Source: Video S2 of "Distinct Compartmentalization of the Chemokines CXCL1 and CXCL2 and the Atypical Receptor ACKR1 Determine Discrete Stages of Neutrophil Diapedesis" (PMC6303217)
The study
The authors use confocal intravital microscopy of the cremaster muscle in living, anaesthetised mice to test what the chemokines CXCL1 and CXCL2 do as neutrophils interact with inflamed venule walls.

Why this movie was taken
It shows a cremaster venule of a Lyz2-EGFP-ki;Acta2-RFPcherry-Tg mouse given local TNF and a blocking anti-CXCL2 antibody. Green: GFP neutrophils. Red: RFP pericytes. Blue: endothelial cell (EC) junctions, labelled in vivo with anti-CD31. Images are 3D reconstructions, typically of half a vessel, and the view may rotate, zoom or hide a channel. One neutrophil is isolated for clarity with a computed surface (Imaris). z stacks were taken every 30 or 60 s; the movie covers 11 min, but playback may not be linear. Venules studied were 20-45 µm wide; no scale bar is visible in the frames seen.

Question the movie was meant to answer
How does a neutrophil inside the venule behave at an EC junction when CXCL2 is blocked, and where does it go over time?

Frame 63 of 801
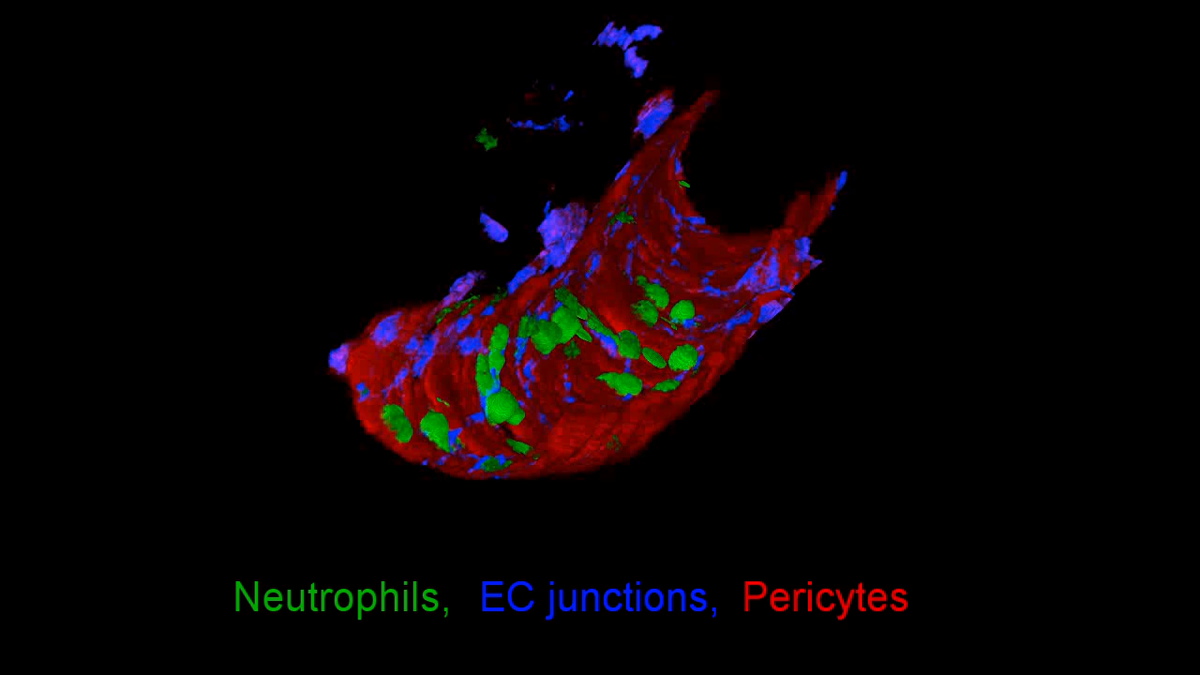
The inflamed venule is a layered barrier that neutrophils must cross to reach the muscle: an endothelial tube sealed by CD31-bearing junctions, then a basement membrane (unlabelled here) and a sleeve of pericytes. From other work, TNF makes endothelium display selectins, ICAM-1 and chemokines, so that passing neutrophils roll, arrest through β2 integrins, crawl over the luminal surface and usually squeeze out between endothelial cells, before moving along the pericytes to a gap. CXCL1 and CXCL2 both signal through neutrophil CXCR2. With CXCL2 blocked and CXCL1 presumably still available, the experiment asks whether a neutrophil that reaches a junction can still commit to one-way passage.

The venule is already well into its response. About fifteen or more GFP neutrophils cluster along the inner face of the opened, trough-shaped pericyte wall. Their presence does not show that recruitment is independent of CXCL2, because they may have arrested before the antibody acted. Some are rounded and others elongated, the latter probably polarised and crawling, though one frame cannot show movement. Several lie against CD31-labelled junctions, which appear as broken segments; this patchiness probably reflects labelling and surface rendering rather than open gaps. Whether each cell is luminal, within a junction or already beneath the endothelium cannot yet be settled.

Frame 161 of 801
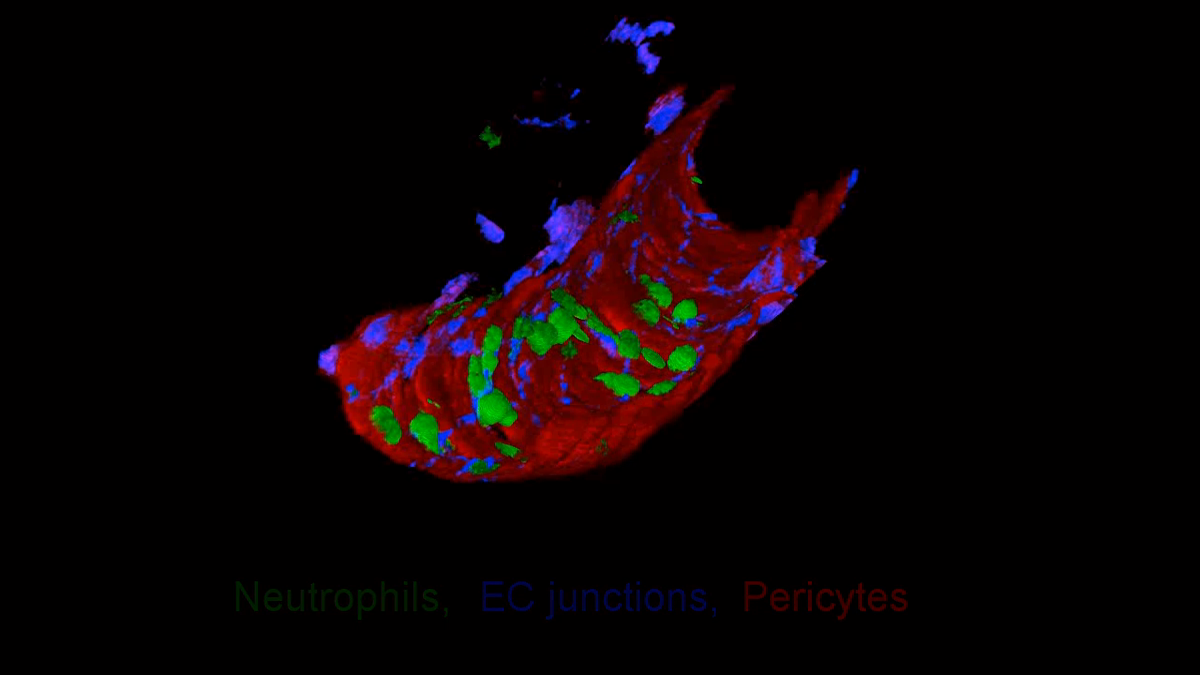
The neutrophils, junctions and pericytes show no biological change over this interval. Every GFP neutrophil keeps its outline and its place against the same CD31 segments, and the whole vessel wall shifts together as the view begins to turn.

This stillness should not be read as arrest caused by CXCL2 blockade. In other inflamed venules, neutrophils crawl at several micrometres per minute and constantly remodel their leading edges, so even firmly attached cells would be expected to change outline between successive z stacks. Such perfectly preserved shapes more likely mean that a single time point is being held on display. The elongated cells lying along junctions therefore remain only candidates for crawling or crossing cells, and neither their direction nor their commitment to passage can be judged yet.

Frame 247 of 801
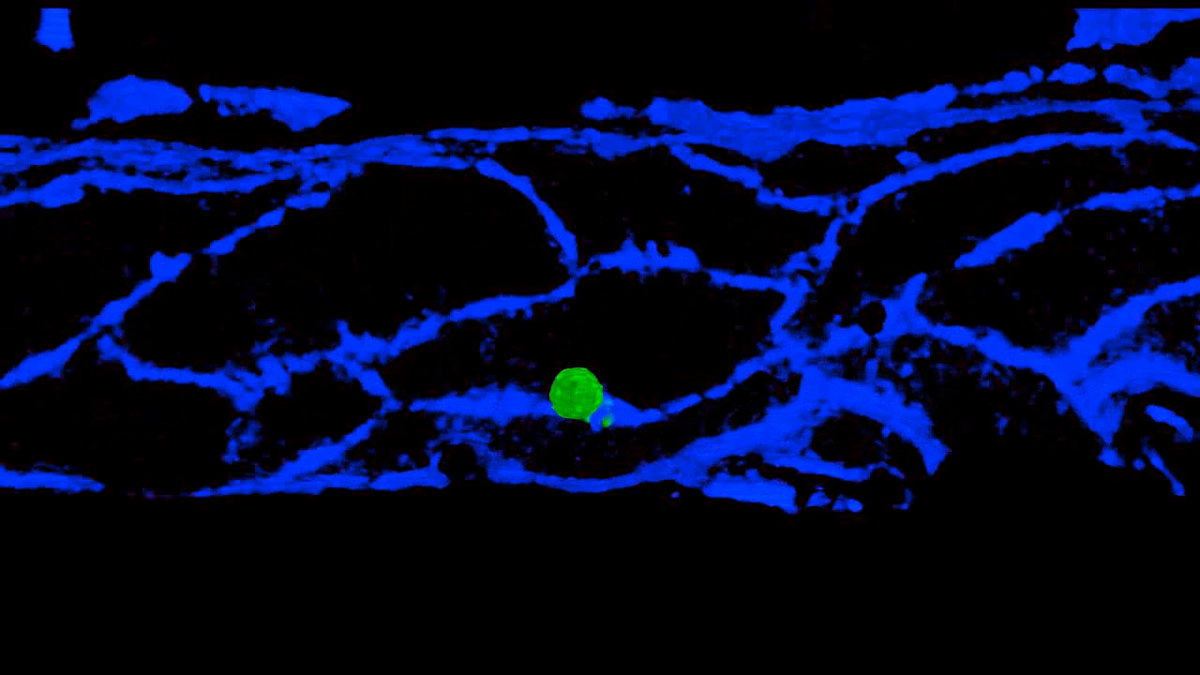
The neutrophil now singled out sits directly on a border between two endothelial cells, the usual site of paracellular crossing. Its rounded body covers part of the CD31-labelled junction, so with the vessel opened towards us most of the cell is probably still luminal. A small GFP-positive fragment beside it is overlain by CD31 signal and stays on display when the other neutrophils are removed, so it probably belongs to this cell and could be a protrusion already probing beneath the junction; one viewpoint cannot confirm a breach.

Before the neighbours are hidden, a second neutrophil can be seen straddling the endothelium farther along the wall. Its rounded body fills a gap in the CD31 network near a meeting of several borders, and another lobe lies under the adjacent CD31 signal. Crossing attempts are therefore under way at more than one site with CXCL2 blocked. Elongated neighbours also lie very close to the singled-out cell.

Seen face-on, the endothelium forms a largely continuous mosaic of elongated cells, supporting the earlier view that its broken appearance was not widespread junction opening. Dark spaces in the pericyte sleeve are probably gaps a neutrophil could later use.

The neutrophil keeps its place on the junction while the others and the pericytes are hidden from display; they have not left. Whether it can cross remains open.

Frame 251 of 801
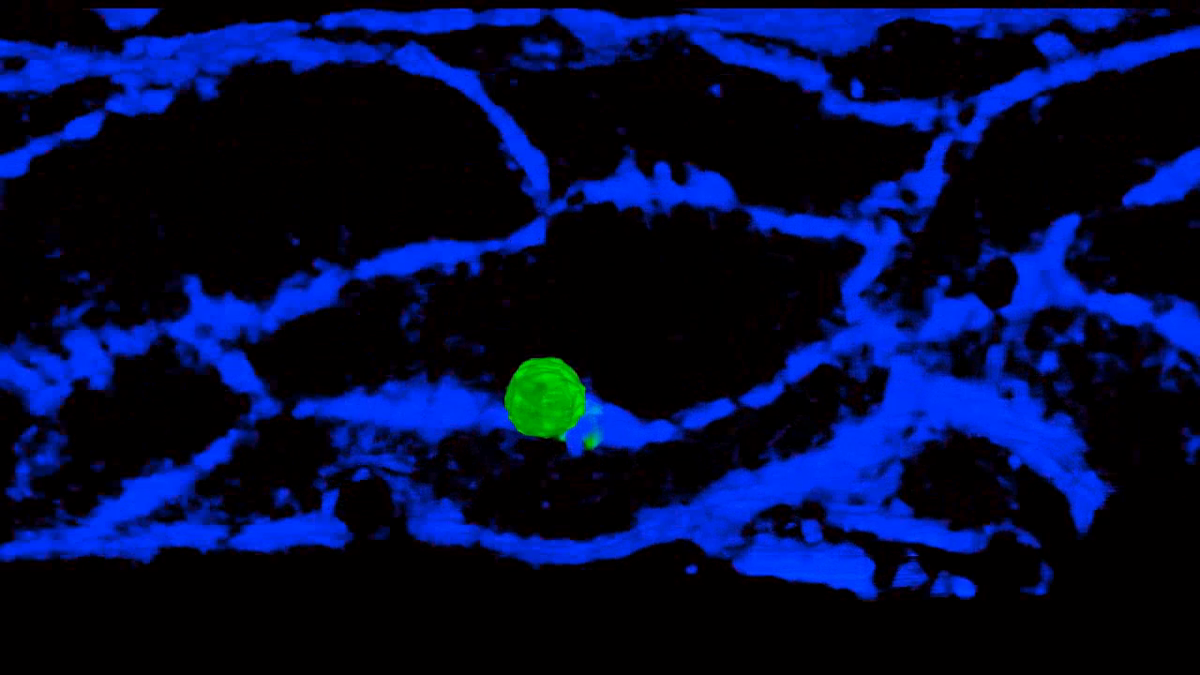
The neutrophil has not visibly moved or changed shape. It stays rounded on the same endothelial border, and its apparent growth is only the view zooming in, since the CD31 network enlarges with it. This interval therefore says nothing yet about how long the cell dwells there or how CXCL2 blockade affects it.

The closer view does sharpen the contact. The small GFP-positive fragment still lies at the cell's edge, interleaved with CD31 signal, which fits a protrusion entering the junction while most of the body remains luminal. It could also be GFP signal lying outside the computed surface.

Farther along the wall, near where several endothelial borders meet, CD31 surrounds a rounded gap roughly half this neutrophil's diameter. This is the place where the second neutrophil sat before the neighbours were hidden, with its rounded body in the gap and a lobe under the adjoining CD31. The gap is therefore most likely a pore that this hidden cell holds open, rather than missing label. It does not change during this interval.

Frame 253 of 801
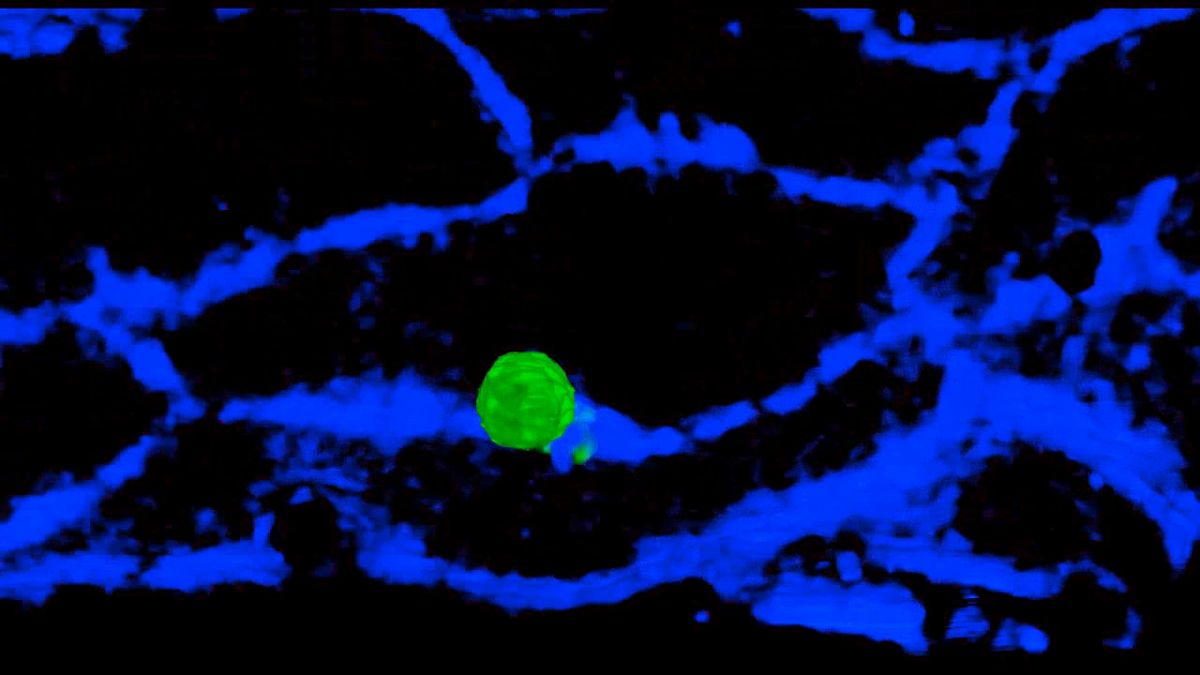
The neutrophil stays on the same endothelial border without visibly moving or changing shape. The cell, the CD31 network and the pore-like gap farther along the wall all enlarge together as the view closes in, so the junction has neither opened nor resealed, and the interval adds nothing about dwell time under CXCL2 blockade.

The closer view shows a small tab of CD31 signal between the rounded body and part of the GFP-positive fragment. If the fragment belongs to this neutrophil, as seems likely, the cell may be reaching around or under the endothelial edge while its body stays luminal, an early step in paracellular crossing. No continuous link between the two is visible, so this remains a guess.

The compact shape does not show that the cell is pausing: the computed surface can smooth away thin protrusions, and only movement over time can tell.

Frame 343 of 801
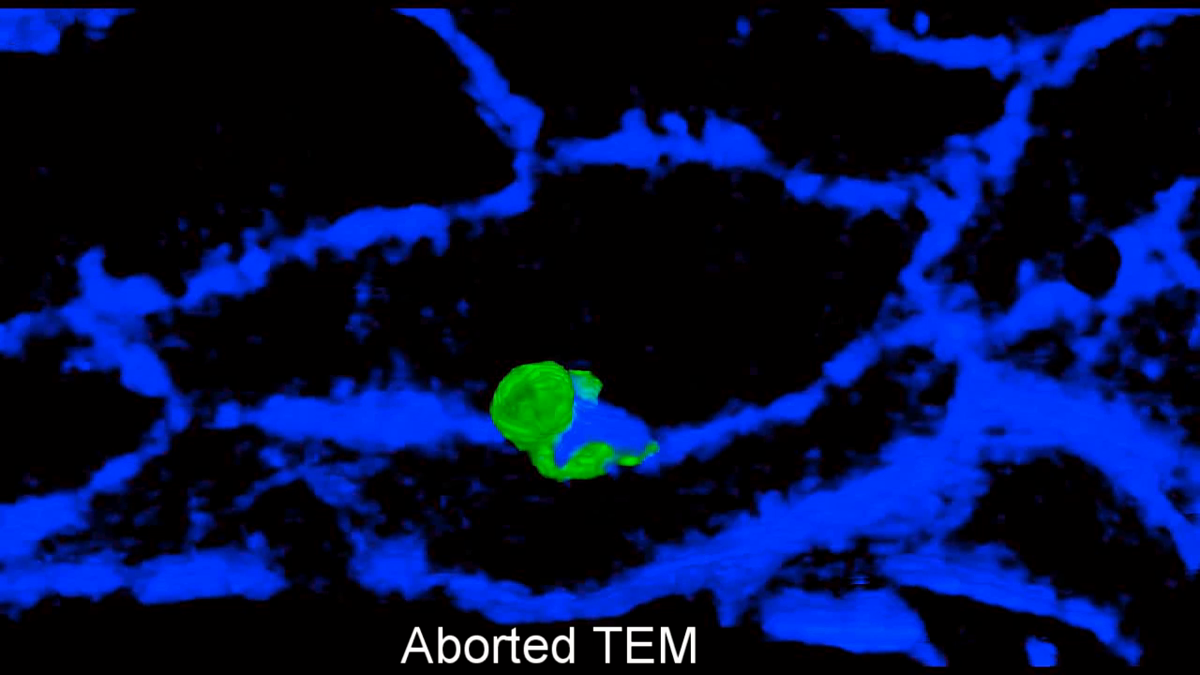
The neutrophil is now pushing part of itself through or under the endothelial border, the opening move of paracellular crossing. A lobe continuous with its rounded body extends along one side of the junction, then a smaller lobe appears on the other side, with CD31 signal lying across the cell between them. This arrangement fits a front spreading beneath the endothelial edge while the rear stays luminal. The rounded part looks slightly smaller as the lobes grow, as expected if cell contents are moving forward, probably driven by actin and integrin adhesion.

The visible link to the body supports the earlier guess that the fragment belonged to this cell. With CXCL2 blocked, the neutrophil can therefore still engage and apparently breach a junction. The caption labels this an aborted transendothelial migration (TEM), but no retreat has yet occurred. After both lobes appear, the cell's shape stays fixed, probably a held time point rather than a stall.

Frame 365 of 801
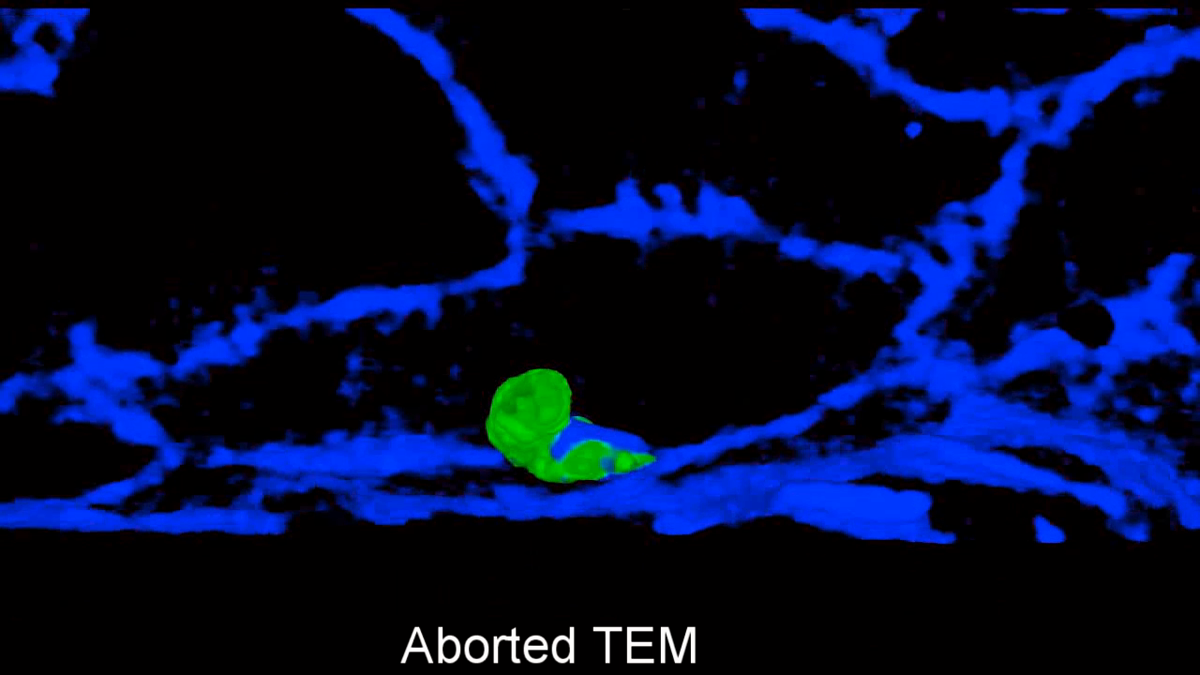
The neutrophil is caught straddling the endothelium partway through a crossing, and its shape is being shown from the side rather than changing. The junction network flattens steadily as the view tilts, so this is one held time point.

Seen more edge-on, the rounded body stands clear of the CD31-labelled border, probably in the lumen, while the lobes lie low against the wall with a narrower neck between. The small far lobe drops out of sight behind the CD31 signal; this is hiding by the tilt, not retraction, and fits a lobe lying beneath the endothelial edge. This strengthens the earlier reading of a breach, although without a basement membrane label the depth reached remains uncertain.

A bulky rear and a narrow neck are typical of neutrophils squeezing through junctions in other venules. With CXCL2 blocked, this cell still gets this far. The captioned abortion, a withdrawal back into the lumen, has not yet happened.

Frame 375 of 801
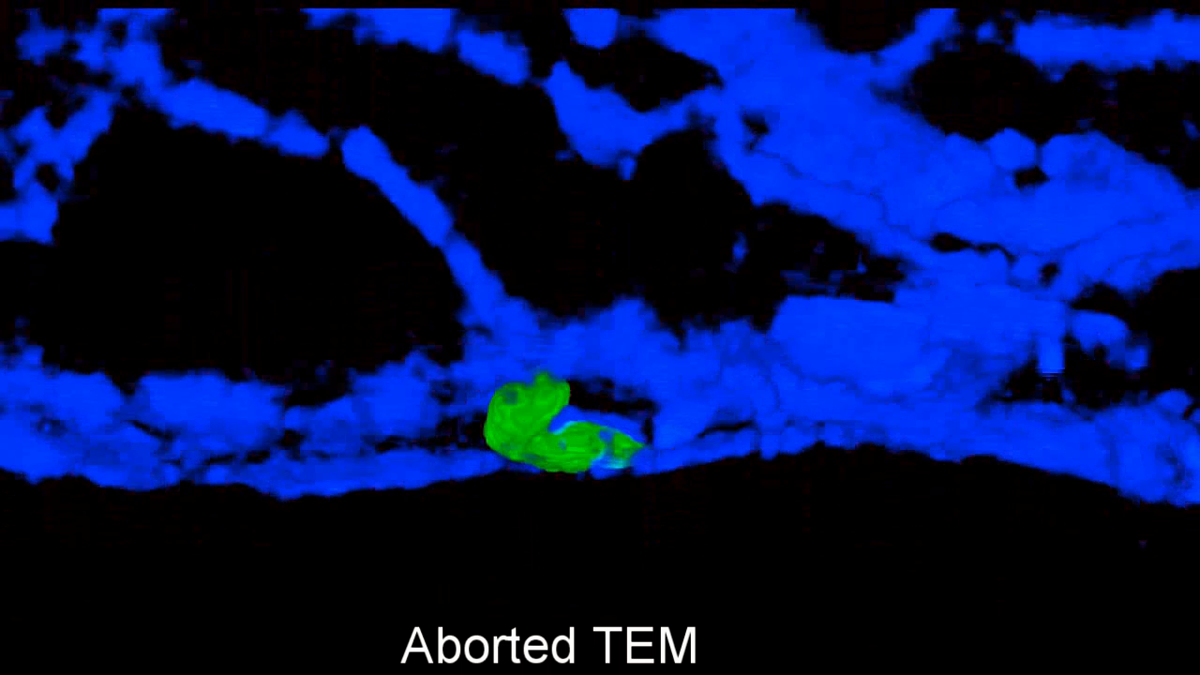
The neutrophil is still straddling the endothelium, and we can now see its abluminal side. Cell and junctions appear held at one time point: the patch of wall carrying the neutrophil flattens to edge-on, then seems to be viewed from outside the vessel, so no advance or withdrawal has occurred.

Edge-on, the rounded body stands on the luminal side while CD31 signal hides the lobes. Past that angle the order reverses: the lobes come into clear view low on the wall and CD31 covers much of the body, part of which then shows again from a further angle. A cell lying wholly in the lumen should not swap sides like this, so the swap strengthens the case that the front has passed the junction with CXCL2 blocked.

The dark space beside the cell is not necessarily an open pore, because CD31 mainly outlines borders and leaves endothelial cell bodies unlabelled. How far the front lies beneath the endothelium, and whether it touches the basement membrane or pericytes, remains unknown.

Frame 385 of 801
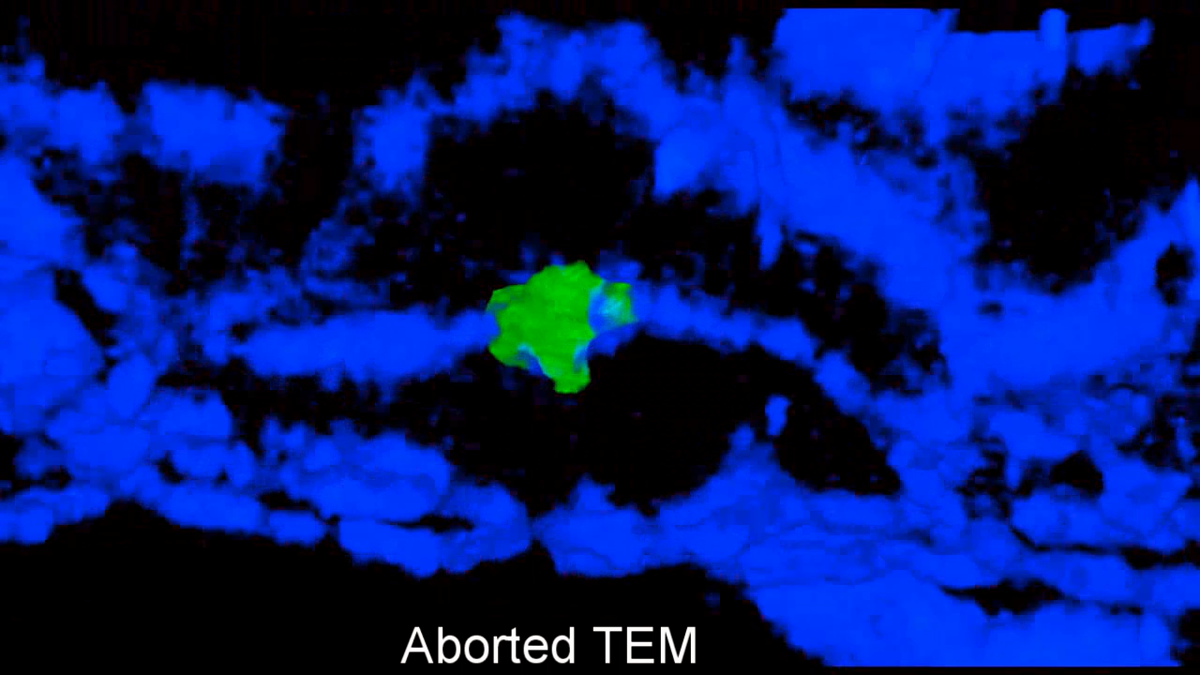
The neutrophil is still held partway through its crossing, and the turning view now shows what is probably its abluminal face. A broad, ragged GFP surface lies over the junction with little CD31 in front of it, and the CD31-labelled border runs into the cell from both sides. This fits a front that has passed between the endothelial cells and spread beneath them, and it strengthens the case for a breach under CXCL2 blockade. The broad outline is the front seen face-on, not new spreading, because the whole junction network turns with the cell.

CD31 signal still crosses between the main face and a small side lobe, and edges a lower projection. These parts probably lie within the junction or are gripped by its margin, so the front may not be fully clear of the endothelium. No withdrawal has happened yet, and nothing here shows contact with pericytes, which remain hidden.

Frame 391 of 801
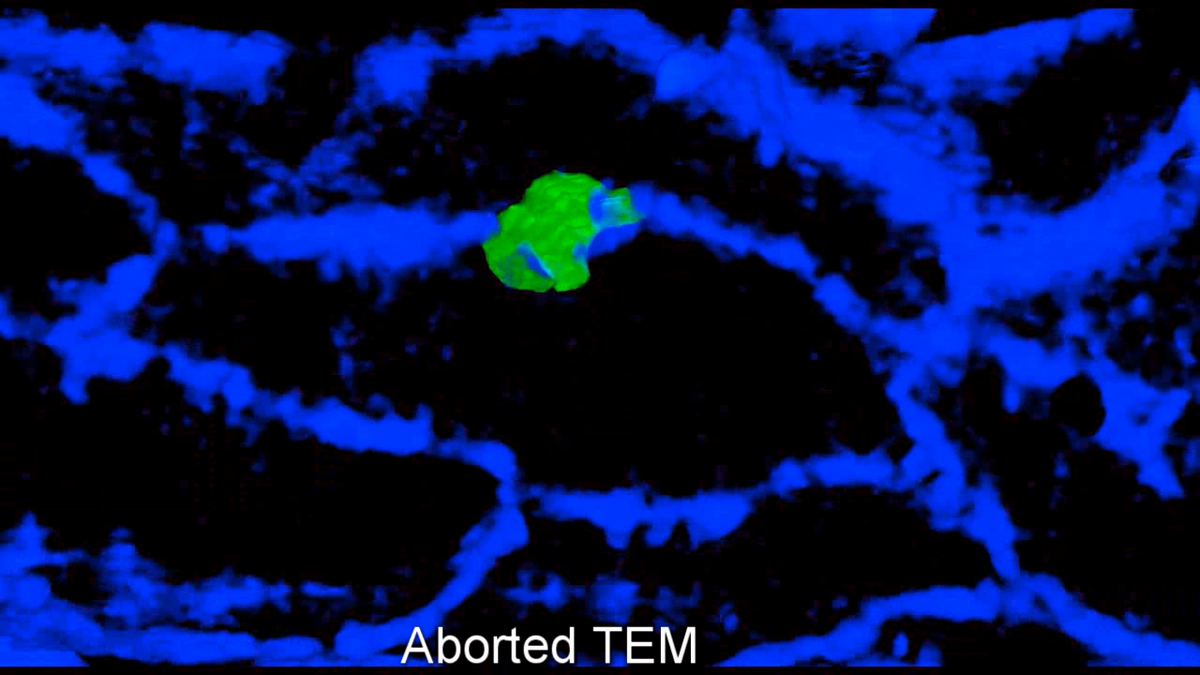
The neutrophil remains lodged in the endothelial border with no sign of advance or withdrawal. The junction network opens out around it only because the view turns face-on to the wall.

This angle shows the crossing site better. The junction pattern is now the mirror image of the luminal view, so we are looking at the outer face of the endothelium. The cell sits partway along the border shared by two endothelial cells, not at a corner where several meet, and CD31 signal runs up to it from both sides. The surrounding borders form largely continuous outlines, so CXCL2 blockade has not visibly loosened the junctions around this cell.

A sliver of CD31 now appears enclosed within the GFP outline, and beyond it a rounded part of the cell begins to show. This is probably the luminal rear coming into view through the unlabelled endothelial cell body, with the sliver marking the endothelial margin that lies between rear and front. Another strand still separates the small side lobe from the main mass. Together these fit a cell straddling the border rather than fully through it.

